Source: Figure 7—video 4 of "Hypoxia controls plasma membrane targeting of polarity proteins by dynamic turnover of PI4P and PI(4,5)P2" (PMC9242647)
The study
The authors use live imaging in Drosophila follicle cells and cultured human cells to study the membrane lipids PI4P and PI(4,5)P2 (PIP2), and proteins that bind the plasma membrane electrostatically, under low oxygen or ATP inhibition.

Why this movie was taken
It follows sensors for both lipids in the same HEK293 cell during temporary ATP inhibition. Cells were starved in glucose-free medium for 6 h, then imaged live by confocal microscopy at 37 °C. 2-deoxyglucose (10 mM) and antimycin (2 µM) were added to inhibit ATP production and later washed out; the times of addition and washout are not given. Left panel, green: P4M×2::GFP, a PI4P sensor. Middle, magenta: PLC-PH::RFP, a PIP2 sensor. Right, grey: unlabelled; probably the far-red plasma membrane dye (CellMask) that the methods say was added when needed, but this is not certain. The printed clock runs from 0 to 91 min, with roughly one distinct image per minute. No scale bar is visible in the frames supplied.

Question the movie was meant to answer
Where is each lipid sensor in the cell over the course of drug treatment and washout, and how do the two compare in timing?

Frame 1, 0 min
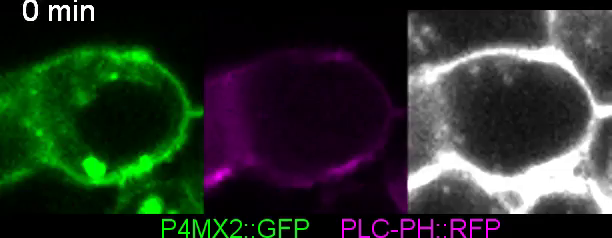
This HEK293 cell keeps two phosphoinositides on the inner face of its plasma membrane by constant, ATP-consuming turnover. PI4-kinases phosphorylate PI to PI4P, and PIP5-kinases convert PI4P to PIP2, while phosphatases and phospholipase C remove them. Both lipids contribute negative charge that helps hold polybasic proteins at the membrane. P4M×2::GFP binds PI4P and PLC-PH::RFP binds PIP2; when its lipid falls, each sensor should drift into the cytosol. After 6 h without glucose, the cell probably depends largely on mitochondrial respiration, so antimycin with 2-deoxyglucose should cut off its ATP supply and test how quickly each pool runs down and, after washout, is rebuilt.

At 0 min both lipids are still being maintained at the cell surface. P4M×2 lines the plasma membrane and also marks cytoplasmic puncta and larger bright bodies near the cell edge. These are probably Golgi or endosomal PI4P, which P4M is known to label [PMC10216963], though sensor aggregates are possible; the large dark area is probably the nucleus. PLC-PH follows the same edge more faintly, with brighter stretches and no comparable puncta, as expected for PIP2 concentrated at the plasma membrane. The diffuse PLC-PH signal on one side lies beyond a hazy contact, so it is probably unbound sensor in the neighbouring cell. The unlabelled channel outlines this cell and its neighbours, giving an independent guide to the membrane.

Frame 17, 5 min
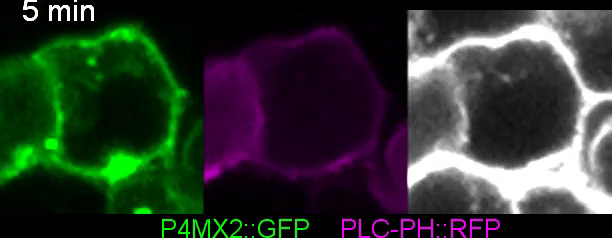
Both lipid pools are still holding at the plasma membrane. Either ATP still lets the PI and PIP kinases match turnover, the inhibitors have not yet acted, or the pools drain too slowly to show after 5 min. P4M×2 keeps a continuous rim. PLC-PH still traces the edge, although its brighter stretches along the lower border have dimmed. That could be an early local loss of PIP2, but the cell is also changing shape and the optical section may have shifted.

The contact with the neighbour resolves from a hazy band into a sharp border in all three channels between about 2 and 5 min, while the cell goes from a smooth oval to an angular outline. A shared change points to the contact turning upright or the focal plane moving, rather than new lipid synthesis there. The large P4M×2 bodies near the lower edge have come together into one mass, by fusion, clustering or overlap.

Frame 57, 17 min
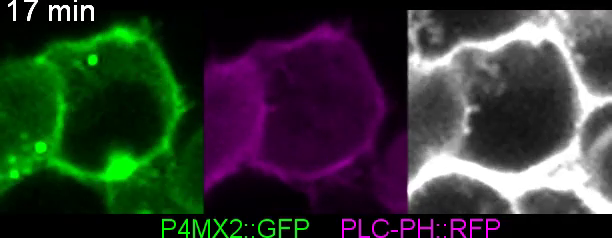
Both lipid pools are still held at the plasma membrane, while this cell begins to show more free sensor. PLC-PH rises steadily inside throughout the interval, about doubling across the nuclear region that P4M×2 leaves dark; unbound PLC-PH is probably small enough to enter the nucleus. PIP2 loss would free this sensor, but the free-side rim brightens in parallel and keeps about the same lead over the interior. A rise in this cell's total PLC-PH signal therefore explains the change better, and the neighbour's interior, nearly flat over the same minutes, argues against a general gain in brightness. P4M×2 keeps a strong rim, but its haze in the upper cytoplasm starts to climb at about 12–13 min and is up by a third or more by 17 min, perhaps the first release from the surface.

Intact rims need not mean intact ATP. In sister cells given the same treatment, an ATP sensor dimmed at about 4–8 min, yet PLC-PH stayed mostly at the surface for roughly 15 min longer. The pools may drain slowly, or residual ATP may suffice for some resynthesis.

The cell surface stays active: a small finger grows at the neighbour contact from about 9 min, marked by the membrane channel and PLC-PH, and fine spikes extend from the free edge, suggesting continued actin remodelling. The scattered P4M×2 puncta give way to one round body by 9 min, while the neighbour's clump resolves into separate bodies, consistent with endomembrane rearrangement.

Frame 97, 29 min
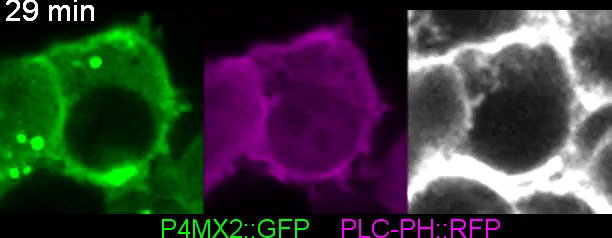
The cell is now probably losing PI4P from its plasma membrane faster than its kinases can replace it. P4M×2 keeps filling the cytoplasm, levelling off by about 25 min, while its rim thins relative to the interior, most clearly along the neighbour contact and the free side. The membrane channel still outlines the cell, so the plasma membrane itself has not gone. The released P4M×2 stays out of the nucleus, which now stands out as a sharp dark disc, probably because the tandem sensor is too large to enter freely.

PLC-PH also keeps rising in both cytoplasm and nucleus, leaving darker nuclear patches that may be nucleoli. Its rim stands out less against this brighter interior, but it still exceeds the interior by about the same amount as before and is even clearer at the neighbour contact. The rising total signal can explain that loss of contrast, so PIP2 may have fallen little yet. The P4M×2 redistribution is therefore the firmer sign of lipid loss so far, although differing sensor affinities prevent a firm ranking. Falling ATP fits this release, although drug timing is unknown.

The bright P4M×2 bodies persist, the lower one flattening against the nucleus, so the sensor loss is mainly from the surface. The free edge becomes more ragged and spiky, suggesting cortical remodelling or slight retraction.

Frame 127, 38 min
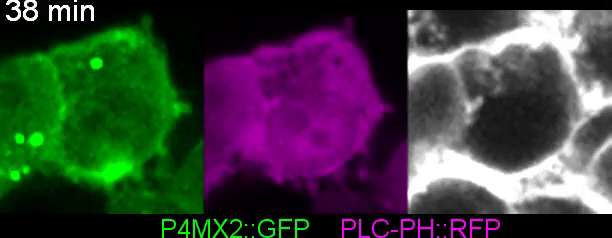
The cell's nuclear barrier abruptly stops excluding P4M×2. The nucleus is still dark at 30 min, mostly filled by 31 min and nearly three times brighter by 32 min, while the cytoplasm above it dims slightly, so the existing free sensor has probably spread into a larger volume. PLC-PH, until now somewhat weaker in the nucleus than in the cytoplasm, steps up there in the same minute and becomes nearly even across both. A focus shift is unlikely, because the nuclear outline persists in PLC-PH and the membrane channel stays dark there. One step shared by two sensors suggests an envelope rupture or sudden leak under energy stress. Wider nuclear pores are possible but less supported, since depleting ATP in U2OS cells did not measurably change pore radius [PMC12945098]. Mitotic breakdown fits less well, since nucleolus-like dark patches remain. This nuclear entry therefore reports permeability, not a sudden loss of PI4P.

Both surface pools probably continue to run down. PLC-PH keeps rising inside, and by 36–38 min its rim no longer stands above the interior along the free and lower sides, lingering mainly along the upper border. That suggests substantial PIP2 loss, though the rise in total signal also masks the rim. P4M×2 keeps a thin, patchy rim, so some PI4P probably remains. The bright P4M×2 bodies persist, and neither sensor shows recovery.

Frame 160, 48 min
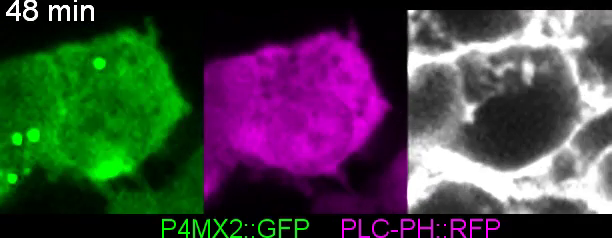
The cell has now lost most of the PI4P its sensor can detect at the plasma membrane. P4M×2 fades gradually from the free side and the neighbour contact, where a line is still visible at 42 min, while its cytoplasmic and nuclear signals climb together by about half. By 46–48 min it is almost uniform up to the edge, as expected if sensor leaving the surface joins one free pool. PLC-PH also has no distinct rim, so PIP2 is probably strongly depleted too. The membrane channel still outlines the cell, so the sensors have left a surface that persists. Without ATP for lipid kinases, phosphatases and other turnover probably drain both pools. P4M×2 kept its rim longer, but different sensor affinities and rising PLC-PH signal limit that comparison.

The bright P4M×2 bodies remain, indicating resistant endomembrane PI4P or aggregates. Membrane-channel structures brighten in the upper cytoplasm from about 44 min, perhaps dye-filled endosomes or infolded membrane, while dark PLC-PH gaps there suggest swollen organelles. Between 46 and 48 min the outline changes and PLC-PH brightens abruptly. The change affects all channels at once, so a focus shift or a medium exchange could contribute; sister recordings show a similar jump at about 46–49 min, ahead of their ATP recovery. Neither rim has recovered.

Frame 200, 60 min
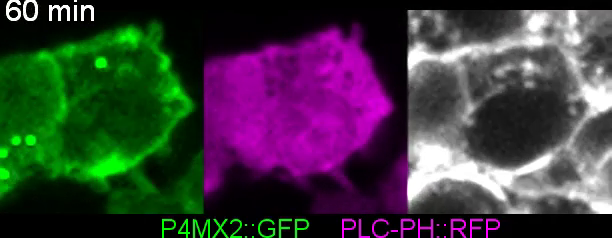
The cell is now rebuilding PI4P at its plasma membrane, which suggests ATP production has resumed, probably after washout. P4M×2 marks the neighbour contact clearly by 56 min, gathers in patches along the free edge, and forms a nearly continuous rim by 60 min. From about 54 min the cytoplasm and nucleus dim together, so existing sensor is being recaptured. The nuclear dimming suggests P4M×2 can still leave that compartment. The membrane channel grows dimmer rather than brighter from about 50 min, which argues against membrane build-up or focus alone. In sister recordings the membrane dye likewise fades before the ATP sensor recovers, so the dimming may mark the washout itself.

PIP2 has not clearly recovered: PLC-PH stays diffuse, without a distinct rim, although its nuclear signal begins to dip at 59–60 min, perhaps the first recapture. PI4P returning first fits its role as PIP5-kinase substrate, although PLC-PH's affinity and high free signal could hide a small PIP2 gain.

The patches near the pointed free corner may be local synthesis sites or folded membrane. P4M×2 also labels a new structure in the upper cytoplasm from about 54 min, ring-like by 60 min, near the membrane-channel-positive structures; this may be PI4P returning to a Golgi or endosomal membrane.

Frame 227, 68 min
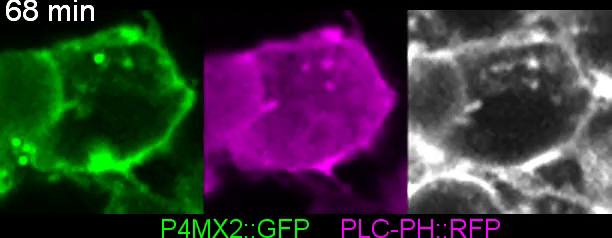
The cell is now starting to rebuild PIP2 on a plasma membrane already restocked with PI4P. PLC-PH hints at an edge along the lower border from about 62 min. By 65–68 min it also gathers at the free corners and a finger at the neighbour contact, while its interior dims relative to the neighbour's. That points to recapture of free sensor, though the rim is still patchy. The lag of several minutes behind P4M×2 fits PIP5-kinases working on newly made PI4P, but PLC-PH's binding threshold could also delay its return.

P4M×2 now forms a smooth, nearly continuous rim, and the nucleus has darkened further, so PI4P recovery continues to draw sensor from both compartments.

The contact finger appears in P4M×2 and the membrane channel before brightening in PLC-PH, suggesting folded membrane that later gains PIP2. The dark PLC-PH gaps in the upper cytoplasm shrink, perhaps as swollen organelles recover. PLC-PH puncta near membrane-channel structures may be PIP2-bearing internalised membrane; signal bleed-through is possible.

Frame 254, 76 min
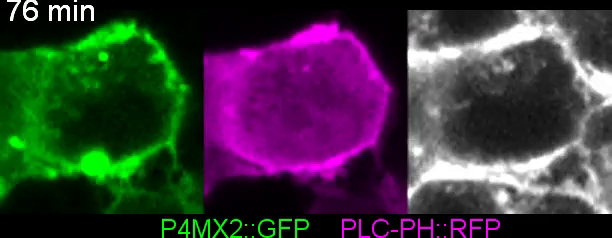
The cell is now restoring PIP2 around most of its surface. PLC-PH turns from a patchy edge into a nearly continuous rim along the lower and free sides by about 70–72 min, and by 76 min that rim stands clearly above the interior. Its interior dims further, then levels off by about 74 min. Much free sensor remains inside, so PIP2 recovery is probably incomplete or the sensor is abundant. P4M×2 keeps its rim and stays low in the nucleus, suggesting PI4P supply continues while PIP5-kinases convert part of it.

The membrane channel also brightens along the upper and lower borders, and the neighbour contact blurs from about 72 min, so a changed cell shape or focal plane probably adds to the later gain there. The rim gain at 69–71 min, before that blurring, and the gain on the free side are less easily explained this way.

The upper corner thickens and grows ragged by 74–76 min, suggesting ruffling as cortical actin regulation returns. The contact finger lengthens at 70 min, then fades, and most PLC-PH puncta disappear, by recycling, lipid turnover or leaving focus.

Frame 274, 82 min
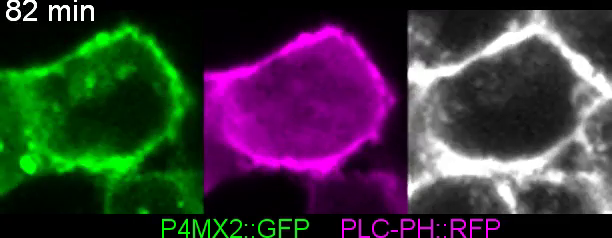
The cell now holds both lipids along nearly its whole surface. PLC-PH forms a bright, continuous rim, and by 79–81 min it also lines the neighbour contact, the stretch that lagged behind. That fits PIP5-kinases continuing to convert restored PI4P. The contact sharpens in P4M×2 and the membrane channel over the same minutes, however, so a more upright membrane or shifted focal plane explains part of the gain. Considerable PLC-PH remains inside, so its redistribution is still incomplete. P4M×2 keeps a strong rim and a dark nucleus, showing that PI4P persists while PIP2 recovers.

P4M×2 also gathers in a patch with bright puncta beside the nucleus, clearest from 80 min. It stays visible as nearby membrane-channel structures fade by 82 min, which favours Golgi or endosomal PI4P over simple dye overlap. The large P4M×2 body at the lower edge disappears as a sphere by about 79 min, probably by leaving the focal plane, though dispersal is possible. The thick upper ruffle thins into a more even border, suggesting that the cortex is settling.

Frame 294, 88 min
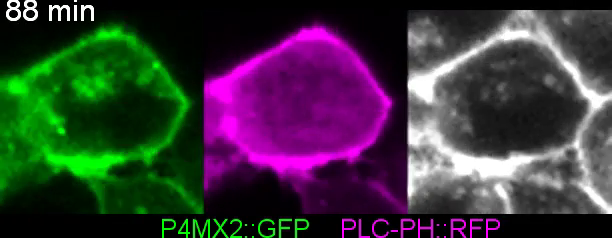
The cell appears to be settling into a recovered state, with PI4P and PIP2 both maintained around the surface. PLC-PH and P4M×2 keep continuous rims on the free sides throughout, so lipid-kinase activity is probably again keeping pace with turnover. P4M×2 stays low in the nucleus, but PLC-PH's interior signal does not clearly fall. The remaining free PLC-PH may mean incomplete PIP2 recovery, or simply more sensor than PIP2 can bind.

The internal PI4P pool becomes more organised: the P4M×2 patch beside the nucleus gathers into a compact cluster by 84–86 min, then resolves into several bright puncta by 87–88 min. This fits Golgi or endosomal PI4P, although membrane-channel puncta reappearing nearby suggest some endocytic membrane or a shifted focal plane.

Both sensors brighten at the upper end of the neighbour contact from 86 min, but the membrane channel does too, so folded or tilted membrane explains this better than local synthesis. The round P4M×2 body near the contact's lower end shrinks from view by 86 min, by dispersal or leaving focus.

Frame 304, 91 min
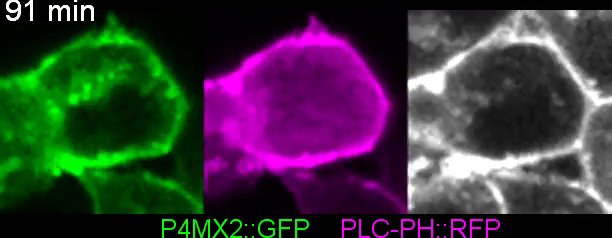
The cell ends the movie with both lipids maintained at its surface. P4M×2 and PLC-PH keep continuous free-side rims. The nucleus stays darker than the cytoplasm in P4M×2, which fits a restored nuclear barrier, but with most sensor bound to membranes again, even a leaky nucleus would look dark. PLC-PH remains abundant inside, with no clear further decline, so full PIP2 recovery cannot be confirmed. The neighbour contact blurs in PLC-PH and the membrane channel, more likely from tilt or focus than from lipid loss.

The internal PI4P compartment spreads from a compact cluster at 89–90 min into a row of puncta along the nuclear edge by 91 min. Membrane-channel puncta fade there, favouring Golgi or endosomal PI4P over newly internalised surface membrane. The upper corner roughens from 89 min and carries a spike by 91 min, visible with both sensors, suggesting renewed actin-driven protrusion.

Across the movie, PI4P visibly returned to the surface before PIP2, consistent with its role as precursor; sensor affinity still limits exact timing.

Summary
The cell maintains PI4P and PIP2 at its plasma membrane by continual kinase activity against phosphatases and other turnover, so both pools depend on ATP. Both sensors marked the surface at 0 min. PLC-PH rose inside from the first minutes, but its rim at first rose with it; that rim lost its contrast between about 30 and 36–38 min. P4M×2 began filling the cytoplasm at about 12–13 min, entered the nucleus at 30–32 min together with a step in nuclear PLC-PH, and lost nearly all its rim by 46–48 min. The membrane channel still outlined the cell, so the surface persisted while the detectable lipids fell.

Recovery, probably after washout, ran in sequence. A jump in all channels at 47–48 min and membrane-dye fading from about 50 min resemble sister recordings, where both preceded ATP recovery. P4M×2 returned in patches by about 56 min and as a nearly continuous rim by 60 min, while cytoplasm and nucleus dimmed. PLC-PH returned patchily at 62–68 min and lined the lower and free sides by about 70–72 min. This order fits PI4P being the substrate for PIP2 synthesis. Both rims lasted to 91 min, alongside a juxtanuclear PI4P compartment, probably Golgi or endosomal.

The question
The movie answers this partly. Both sensors moved from the plasma membrane to the interior and back (0, 29, 46–48, 60, 72 and 91 min). The return order is clear: at 60 min P4M×2 had a rim while PLC-PH was still diffuse, and PLC-PH formed a comparable rim about 10 min later. The order of loss is less secure. P4M×2 release was the first convincing redistribution, yet PLC-PH lost its distinct rim about 10 min before P4M×2, and its rising total signal may have masked that rim. Sensor affinities differ, PLC-PH can also be pulled off by IP3 [PMC10216963], focus shifted, and this is one cell. Drug times are unknown, so delays cannot be measured here. In sister cells the ATP sensor fell at about 4–8 min and PLC-PH left clearly only from about 20–24 min, so the lipids probably outlast the ATP drop by many minutes.

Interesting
1. P4M×2 flooded the nucleus, mostly within 1 min (30–31 min), as nuclear PLC-PH stepped up. The nucleus emptied from about 54 min and was dark again by about 66–70 min, as free sensor was recaptured, so resealing is not proven. Energy stress may rupture the envelope or loosen nuclear pores, although ATP depletion did not change pore radius in U2OS cells [PMC12945098]. The entry is fairly certain, the mechanism is not. Test with inert GFP multimers, an NLS reporter and a lamin or envelope marker.

2. PLC-PH brightened greatly overall, later in the neighbour too, levelled off at about 48–50 min, and stayed bright inside. In two sister cells, PLC-PH::GFP also filled the interior but returned to near its starting level, so the retained signal here is probably not simply unrecovered PIP2. Sensor arriving from membrane above and below the section adds some, but cannot easily explain the whole rise, and new synthesis seems unlikely without ATP. Fluorophore pH or oxygen sensitivity, or focus, are possible; confidence is low. Test with untargeted RFP, a PIP2-binding mutant, z-stacks and untreated cells.

3. Bright P4M×2 bodies outlasted the surface pool, as similar bodies did in sister cells, and a juxtanuclear cluster became prominent after about 80 min. Endomembrane PI4P may turn over more slowly and then be rebuilt, but aggregates could explain the bodies; confidence is moderate to low. Test with Golgi and endosome markers, a non-binding P4M mutant and isoform-selective PI4-kinase inhibitors.

